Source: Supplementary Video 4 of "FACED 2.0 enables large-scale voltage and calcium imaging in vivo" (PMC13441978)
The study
The authors build a fast two-photon microscope (FACED 2.0) that splits each laser pulse into a line of 100 foci, and test it for imaging neuronal activity in living mouse and larval zebrafish brains.

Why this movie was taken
It tests volumetric imaging of a small brain, with no stimulus described. A nacre larva, Tg[Elavl3:H2B-GCaMP6s], 6 or 7 days old, is mounted dorsal side up in agarose. Neuronal nuclei carry the calcium sensor GCaMP6s (brighter when calcium rises). Activity videos show, in grey, each pixel's change above its own minimum, not raw fluorescence. Volume 480 × 585 × 360 µm, 12 µm between planes, 262.4 ms per volume, binned every 4 volumes (about 1 s per image), 25× 1.05 NA objective. After a title card, single planes play one after another; depth (Z) is printed top left and a clock top right, which presumably restarts at each plane. Scale bar 50 µm.

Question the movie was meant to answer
Can calcium signals from individual neuronal nuclei be followed at different depths of the brain, and where and when do they change?

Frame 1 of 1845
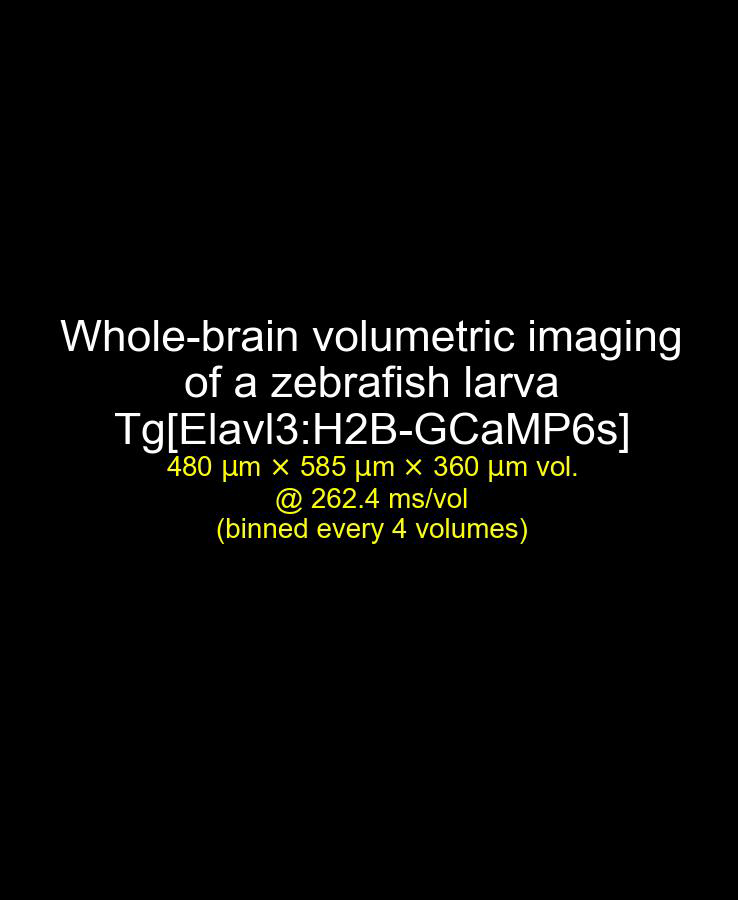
The system is the brain of a 6- or 7-day-old zebrafish larva, which at this age already drives swimming, eye movements and prey capture with roughly 100,000 neurons. Forebrain, optic tectum, cerebellum and hindbrain lie within a few hundred micrometres of the dorsal surface, and the nacre mutation removes the dark melanophores that would block light from above.

When a neuron fires, calcium enters through voltage-gated channels and some spreads into the nucleus. The elavl3 promoter drives GCaMP6s in most differentiated neurons, and the H2B histone tethers it to chromatin, so each responding cell should appear as a separate spot without glow from the surrounding neuropil. The cost is speed: nuclear calcium lags the spikes and the sensor releases it slowly, so signals typically last seconds. Images about 1 s apart can follow them, but not single spikes.

With no stimulus described, the recording probably probes ongoing activity, including any linked to attempted movements in the agarose. Because each pixel is shown above its own minimum, steadily calcium-rich or silent neurons will both look dark.

The brain's present state is unknown: this frame is only the title card, with no tissue, depth or clock yet, so the darkness here says nothing about neuronal silence.

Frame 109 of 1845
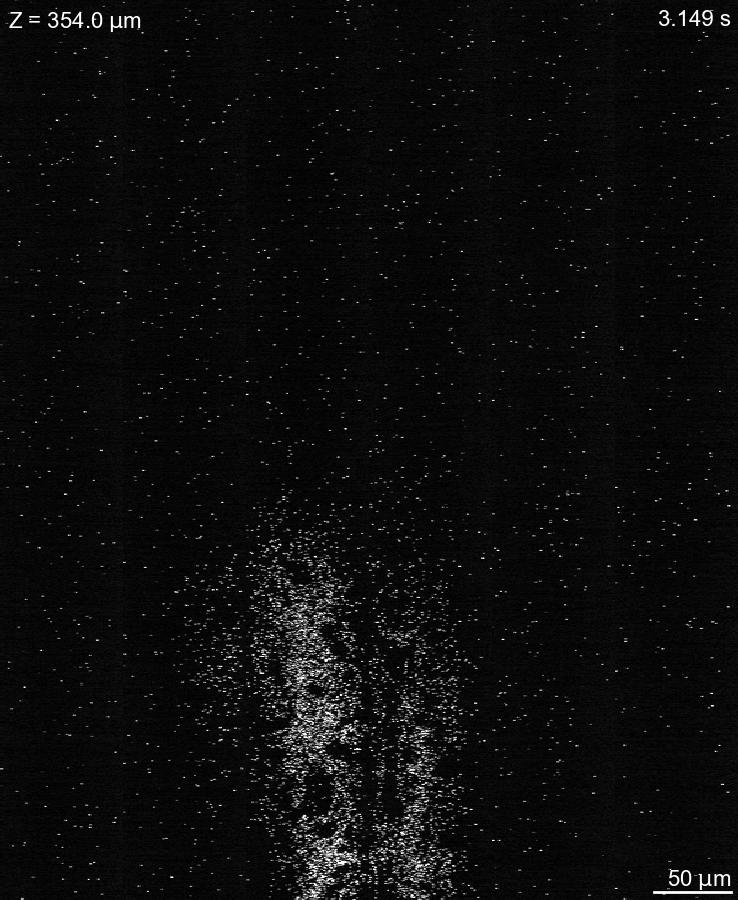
The tissue in this plane (Z = 354 µm) is probably the curved surface over the back of the brain, cut at the dorsal end of the stack. Two fluorescent columns, together about 150 µm wide, make a nearly solid patch that runs out of one end of the field, as a section grazing the top of a rounded head would. Skin or membrane over the hindbrain fits better than neurons, because no filled, nucleus-sized spot stands out, though some labelled nuclei cannot be excluded. The dark line between the columns is straight and sharp, so it may be a join between imaging strips rather than the anatomical midline.

Firing cannot be read here. The signal is scattered single points, and a few also fall outside the head. Above-minimum display turns photon noise into speckle wherever tissue fluoresces, so its density probably traces fluorescent tissue more than calcium rises. One column is denser, which could reflect a tilted head. Rounded gaps within the columns may be vessels or non-fluorescent cells.

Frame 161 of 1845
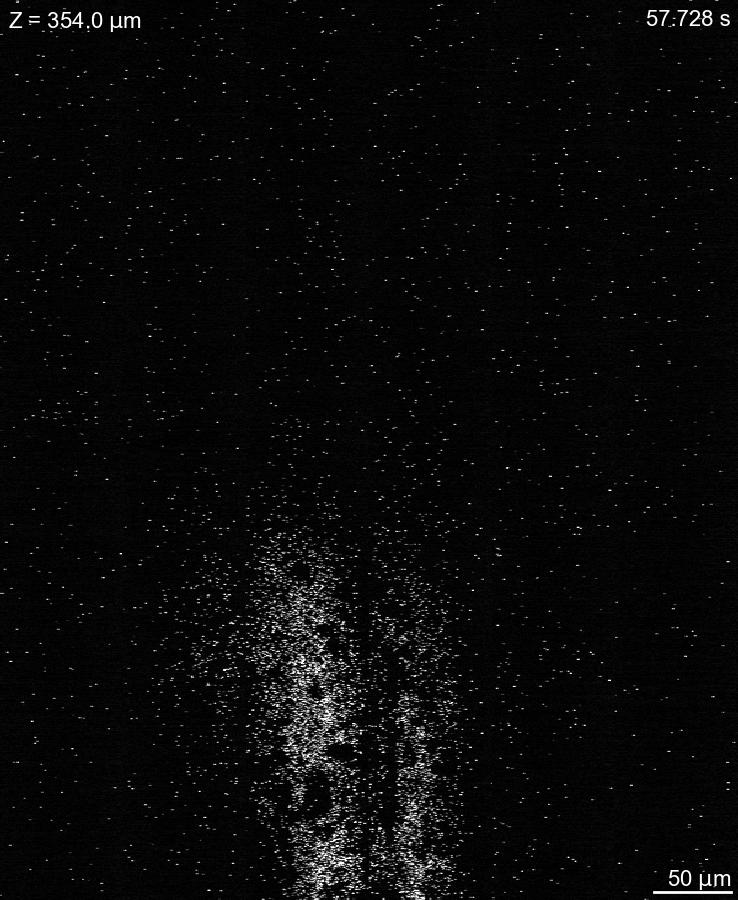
The tissue in this plane shows no resolvable calcium event over about 55 s. A firing neuron should fill its nucleus, roughly 5 µm across, and stay bright for several consecutive images as GCaMP6s slowly releases calcium. Instead the individual points reshuffle while the two columns keep their overall density, which supports photon noise over steadily fluorescent tissue. If this is surface tissue, as I suspect, it says nothing about whether the brain beneath is quiet.

The rounded gaps hold their positions and outlines, so they are real anatomy and the head shows no obvious lasting displacement. The largest, about 20 µm across, is too big to be one inactive nucleus; a vessel or a large unlabelled cell fits better. The dark line between the columns is less trustworthy: it is perfectly straight and a fainter one runs parallel about 80 µm away, so both are probably joins between imaging strips. The denser column stays denser throughout, favouring tilt or uneven light collection over a passing one-sided burst.

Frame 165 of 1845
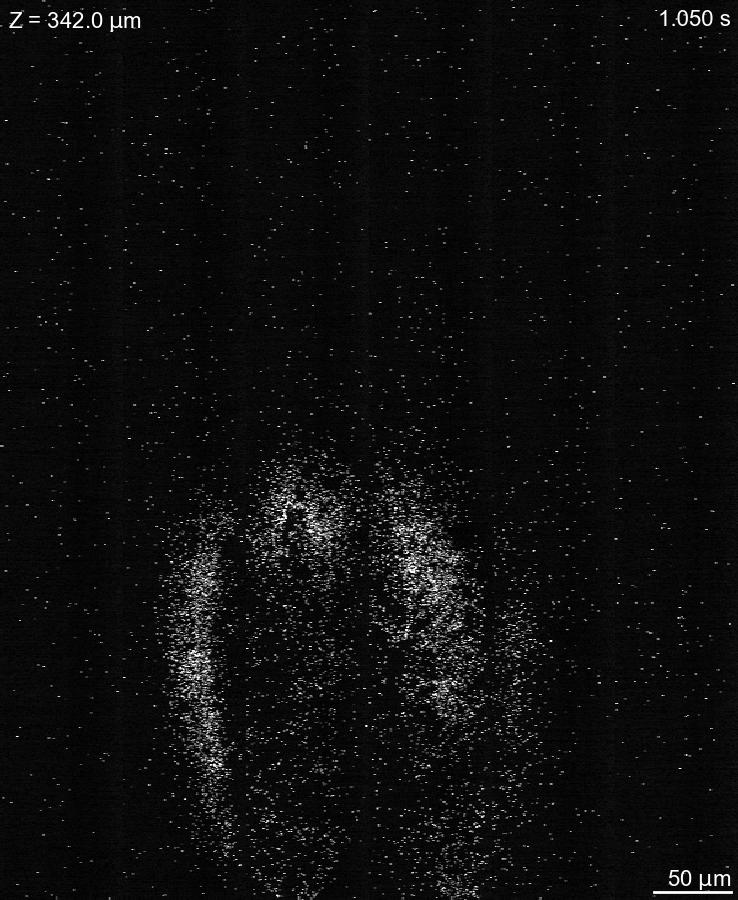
The movie has moved to a plane 12 µm away and the clock has restarted, so the new pattern is different anatomy, not neurons switching on or off. The bright tissue is now an interrupted rim about 240 µm wide, with a thin crescent on one flank and dense clusters at the closed end. It surrounds a dim interior where the solid patch was. A domed surface layer looks like this one step deeper, so the scan is probably descending from the dorsal side, and the rim is more likely skin or membrane than packed neurons. The dim interior would be the first brain tissue.

The crescent is stronger on one flank and the medial cluster on the other, favouring head tilt over one-sided light loss. If the body leaves through the open end, the closed end is rostral.

Speckle still dominates. A bright rim beside a small gap in one medial cluster could be cells or folded surface tissue; one second cannot decide.

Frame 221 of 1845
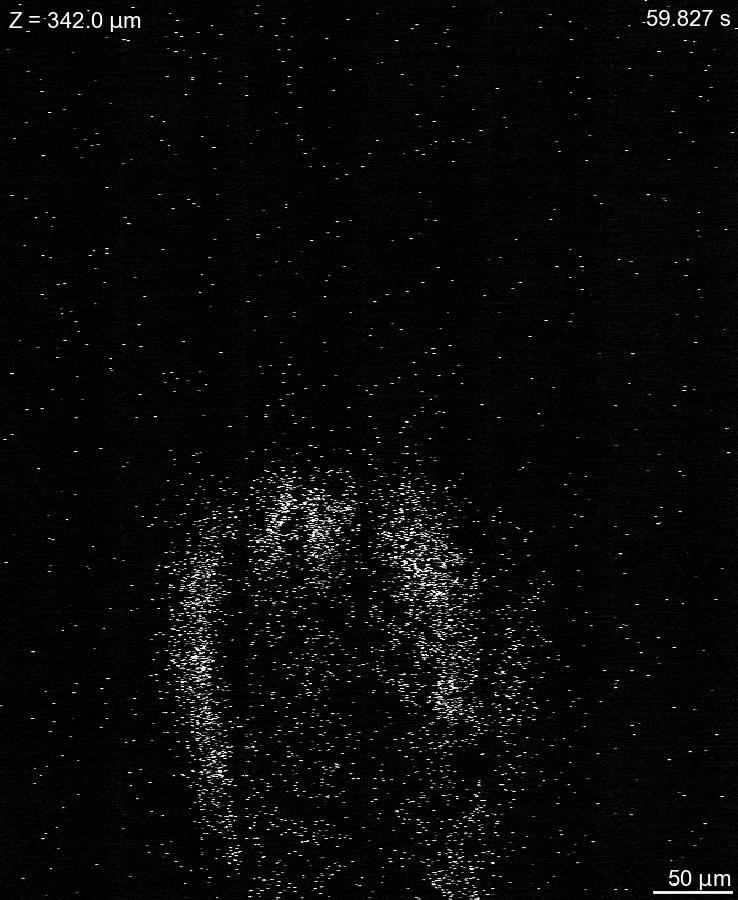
A few cells in the dim interior probably had brief calcium rises in turn, the first plausible neuronal events in the movie. Near the end where tissue leaves the field, a compact, nucleus-sized spot is brightest at about 18 to 22 s and dim by 30 s. A second, about 9 µm away, is lit from 30 to 39 s, and a third, a similar distance on the other side, flares at 39 s. This looks like a small cluster of neighbours firing in succession rather than one neuron firing twice. Across the midline, about 105 µm away, spots appear at 35 to 39 s and 51 to 56 s, and another cell some 45 µm from the first lights at 51 to 56 s. Firing that loads a nucleus with calcium, followed by slow GCaMP6s decay, fits this seconds-long timing. The stable surroundings argue against tissue shift.

The bright rim and its small gap persist unchanged, as expected of surface tissue. The sparser, harsher final speckle extends outside the brain, so it is not a brain-wide calcium drop.

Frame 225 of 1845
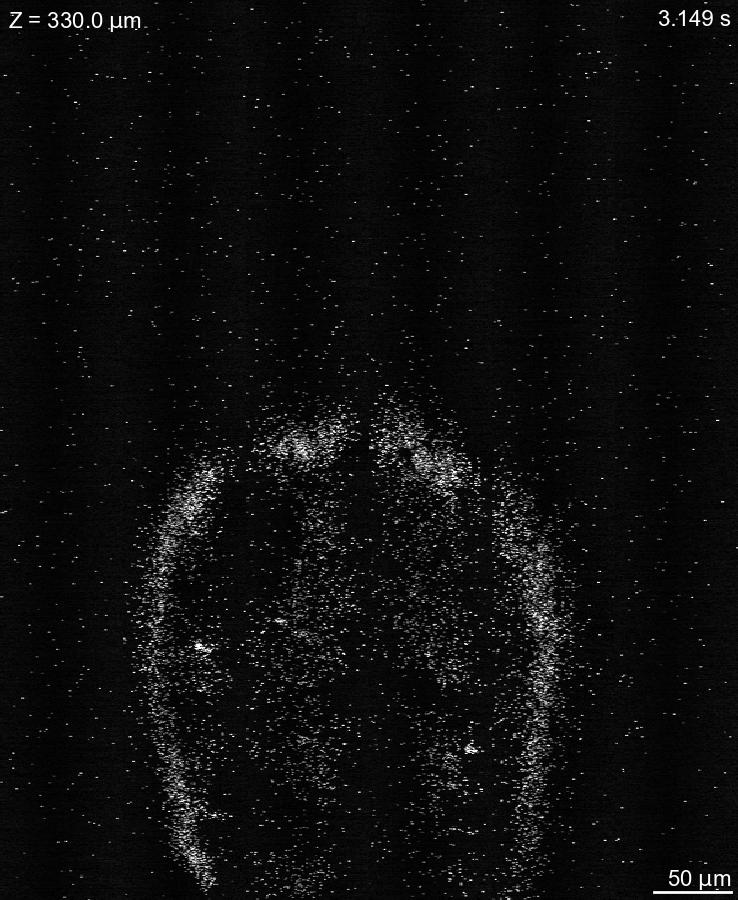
The movie steps another 12 µm and the clock restarts, so the new layout is again different anatomy. The outline has widened to about 270 µm and is nearly symmetric, with a thin fluorescent rim along both flanks and across the closed end. The flank that was faint one plane away now has a full crescent, which supports head tilt as the cause of the earlier asymmetry. The rim is probably surface tissue. Inside it, sparse paired columns give way toward the open end to a darker transverse zone with a few cells behind it, a layout that fits the optic tectum in front of the cerebellum.

Two compact, roughly nucleus-sized spots stand out, one just inside one flank beside the columns and one behind the dark zone on the opposite side; a fainter one lies more medially. All three hold position from about 1 s to 3 s while the surrounding speckle reshuffles, so photon noise is unlikely. They are probably neurons with raised nuclear calcium, already elevated when this sequence began, so their onset cannot be timed. They are not a mirror pair. A fall to baseline would strengthen the case for activity.

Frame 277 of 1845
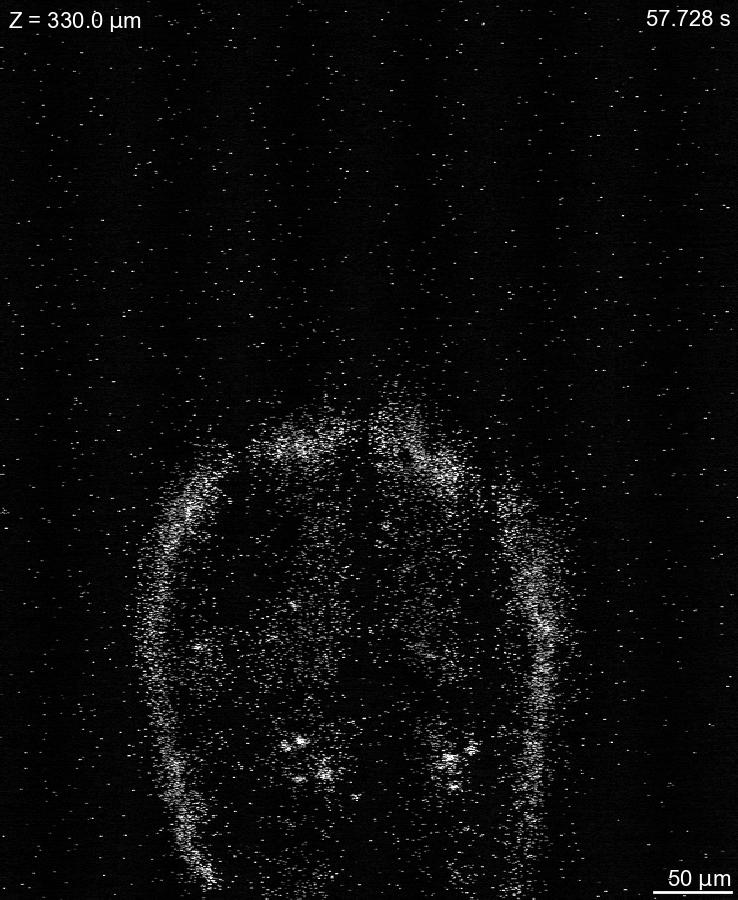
Two small neuronal groups, one on each side of the midline just behind the tectum and so probably in the cerebellum, became active in this plane, the clearest firing in the movie so far. One side led. A cell there was bright by 7 s and stayed lit to 20 s, dimmed at 24 to 28 s, then brightened again by 33 s as neighbours joined it. On the opposite side the first cell lit at about 37 s, and several were bright by 49 to 54 s. At 58 s both groups, about 95 µm apart, remained lit.

The matching levels and overlapping timing suggest shared input or commissural coupling. In larval zebrafish, cerebellar Purkinje cells are active with swimming tasks (PMC5444900), so a motor-related signal is possible, but neither behaviour nor cell identity is known. The staggered onsets argue against one brain-wide burst, and the outline moved by less than half a micrometre.

Of the three earlier spots, the one beside the first-active group dimmed by 7 to 12 s and brightened again at 37 to 45 s, supporting real calcium activity. The opposite flank spot fluctuated and fell after 33 s, and the medial one became hard to separate from noise.

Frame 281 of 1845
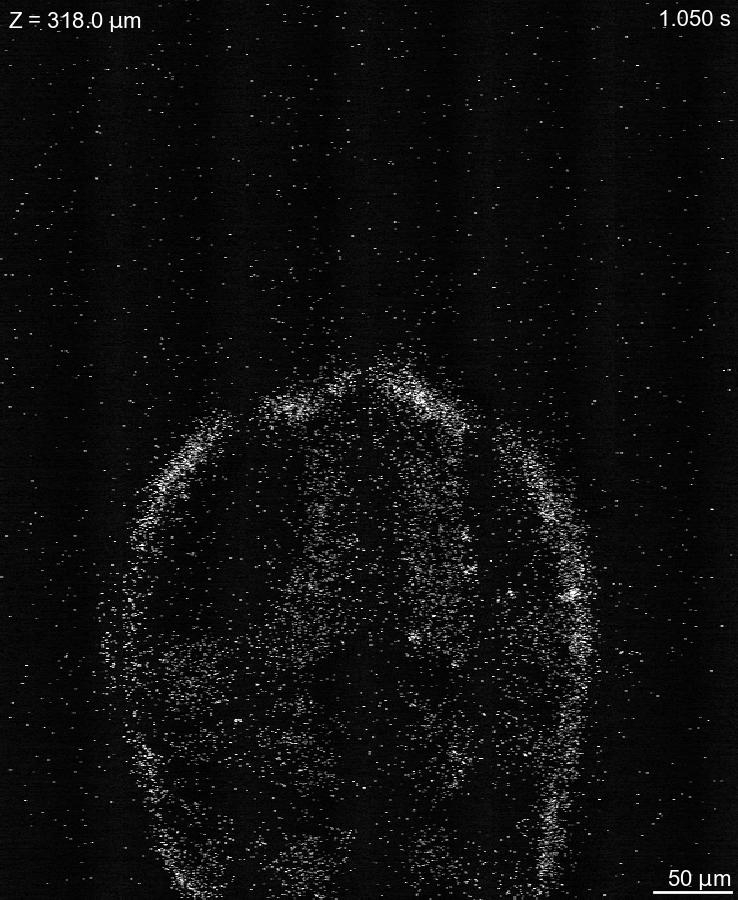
The disappearance of the two active groups is a change of plane, not neurons falling silent: the movie has stepped 12 µm, probably deeper, and the clock has restarted. If the clock marks the same volume time in every plane, this is also before those groups lit up, so whether their activity extends to this depth should be judged at about 20 to 58 s.

The outline has widened again to about 300 µm. Two columns of neuronal nuclei now run back from the closed end, denser on one side of the midline, and stop at a dark arched zone. They resemble the inner cell layer of the two halves of the optic tectum, with the arch as the border to the cerebellum. The dark areas lateral to the columns would be tectal neuropil, which H2B leaves unlabelled. The thin flank bands wrap this interior so evenly that they are probably surface tissue.

A compact spot in one flank band, and fainter ones along the denser column, could be calcium-loaded nuclei. Their onset is unseen, so activity is unproven until they fade or recur.

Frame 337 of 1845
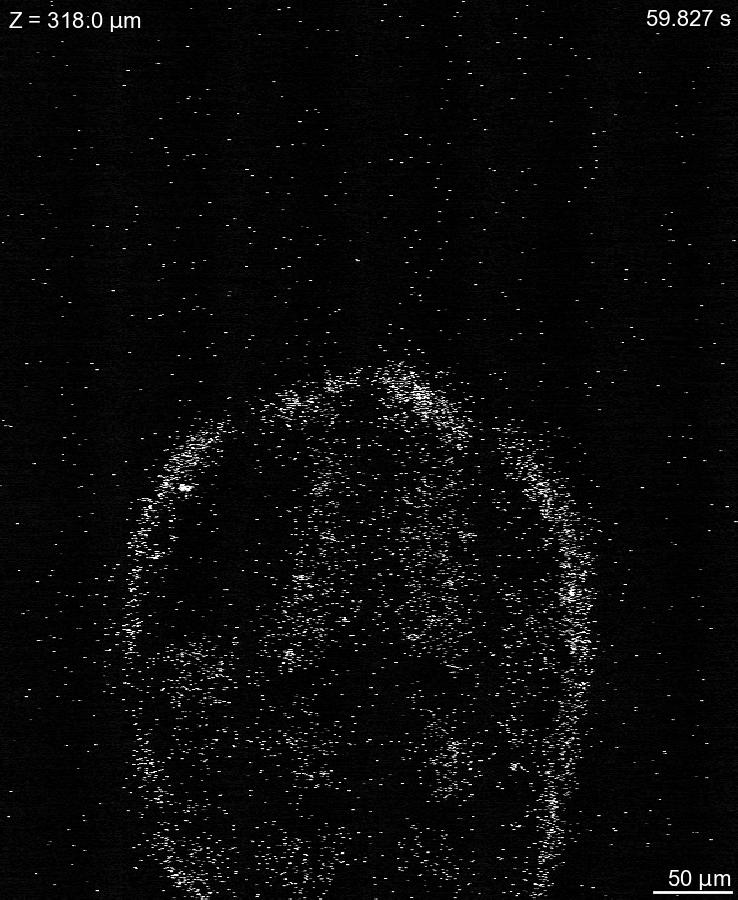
Several neurons in this plane raised their nuclear calcium separately rather than in one shared burst. The clearest, on the inner edge of one flank band, was absent at 1 s, visible by 9 s, brightest at 26 to 30 s and still lit at 60 s. One brief GCaMP6s transient should have faded by then, so this probably reflects sustained or repeated firing. A second cell about 45 µm along the same edge rose to a plateau by 22 s and stayed raised past 50 s. Both sit at the outer margin of the dark tectal neuropil, where superficial inhibitory interneurons have their cell bodies (PMC5702351), so they may be such cells. The compact spot in the opposite band fluctuated without a clear fall, so it is not proof of activity.

Behind the tectum, on the side that led one plane away, two cells were lit from about 22 to 30 s, one of them until 35 s; both fell by 39 s, and the second returned at 47 to 51 s. A cell on the opposite side brightened at 43 to 56 s. The same order, one side first, suggests that the bilateral cerebellar activity 12 µm away reaches this depth in fewer cells. The harsher final speckle again extends outside the brain.

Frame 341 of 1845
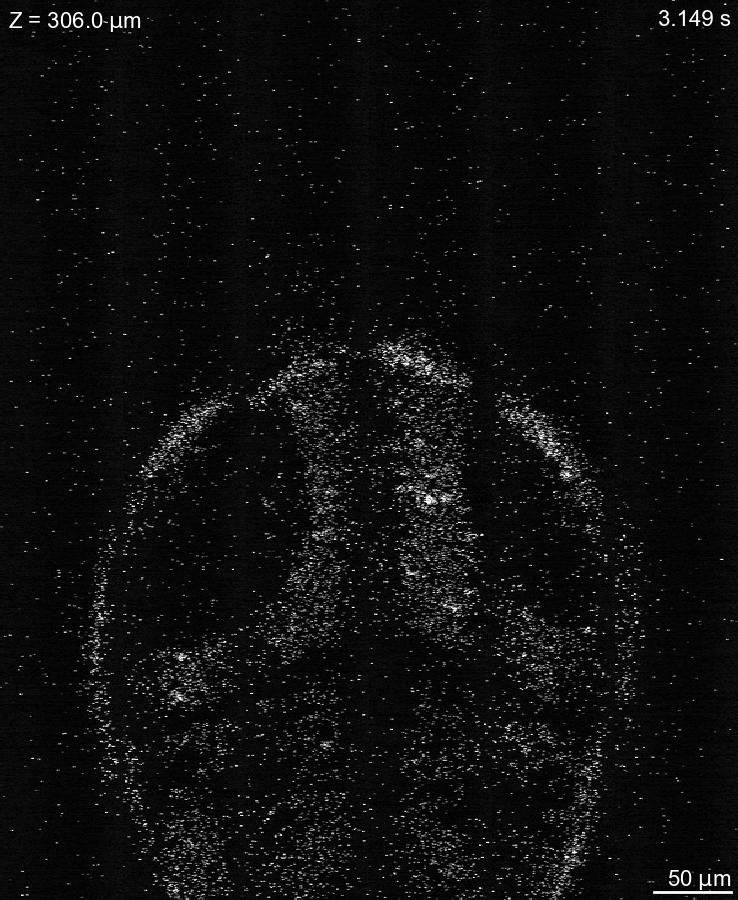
The movie steps another 12 µm and the clock restarts, so neurons have neither switched on nor fallen silent between these images. The outline is now about 350 µm wide. The two columns have become continuous from the closed end to the dark arched zone, and labelled clusters lie lateral to their caudal ends on both sides. This is the layout of the optic tectum: periventricular neurons in paired columns with caudolateral wings, wrapped around dark lateral neuropil. The cerebellum and hindbrain would lie behind the arch.

A few cells may already be calcium-loaded. The strongest is a nucleus-sized spot with a weaker neighbour, midway along the denser column. It holds position at about 2 and 3 s while the speckle reshuffles, and the opposite column has no equal. Fainter spots persist near that column's caudal end and in the flank band on the same side. Photon noise is therefore unlikely for the brightest, but firing is unproven until it fades or recurs.

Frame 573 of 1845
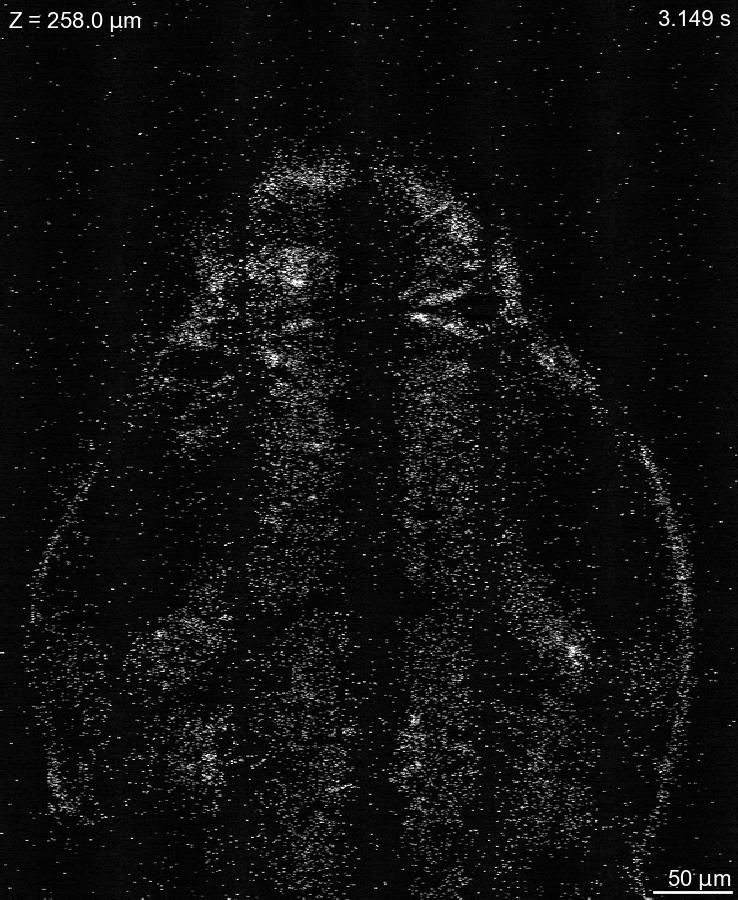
Neurons of the optic tectum fired singly and in small sets while the scan stepped from 306 to 258 µm; the structures emerging in front are deeper anatomy, not recruited cells. At 306 µm the bright column cell faded by 16 s, and another about 15 µm away lit at 33 to 41 s. At 282 µm two cells on the same side, one in a column and one in its wing about 70 µm apart, were bright together at 7 to 12 s, 33 to 41 s and 58 s, and dark between. Spontaneous tectal activity is known to be spatially organised by the circuit (PMC6021757), and shared input or recurrent links would explain this pairing. Behind the tectum at 282 µm, cells on both sides flashed at about 16 to 24 s.

The paired rostral groups are probably the habenulae: at 270 µm one forms a ring around a dark core, and habenular neurons surround neuropils (PMC5670518). Cells in the ringed group were bright at 1 to 3 s and had largely faded by 16 s at both 282 and 270 µm. Signals in neighbouring planes match best at the same clock reading, so the clocks mark the same volume times.

At 258 µm one wing now holds a bright spot near its lateral end, onset unseen.

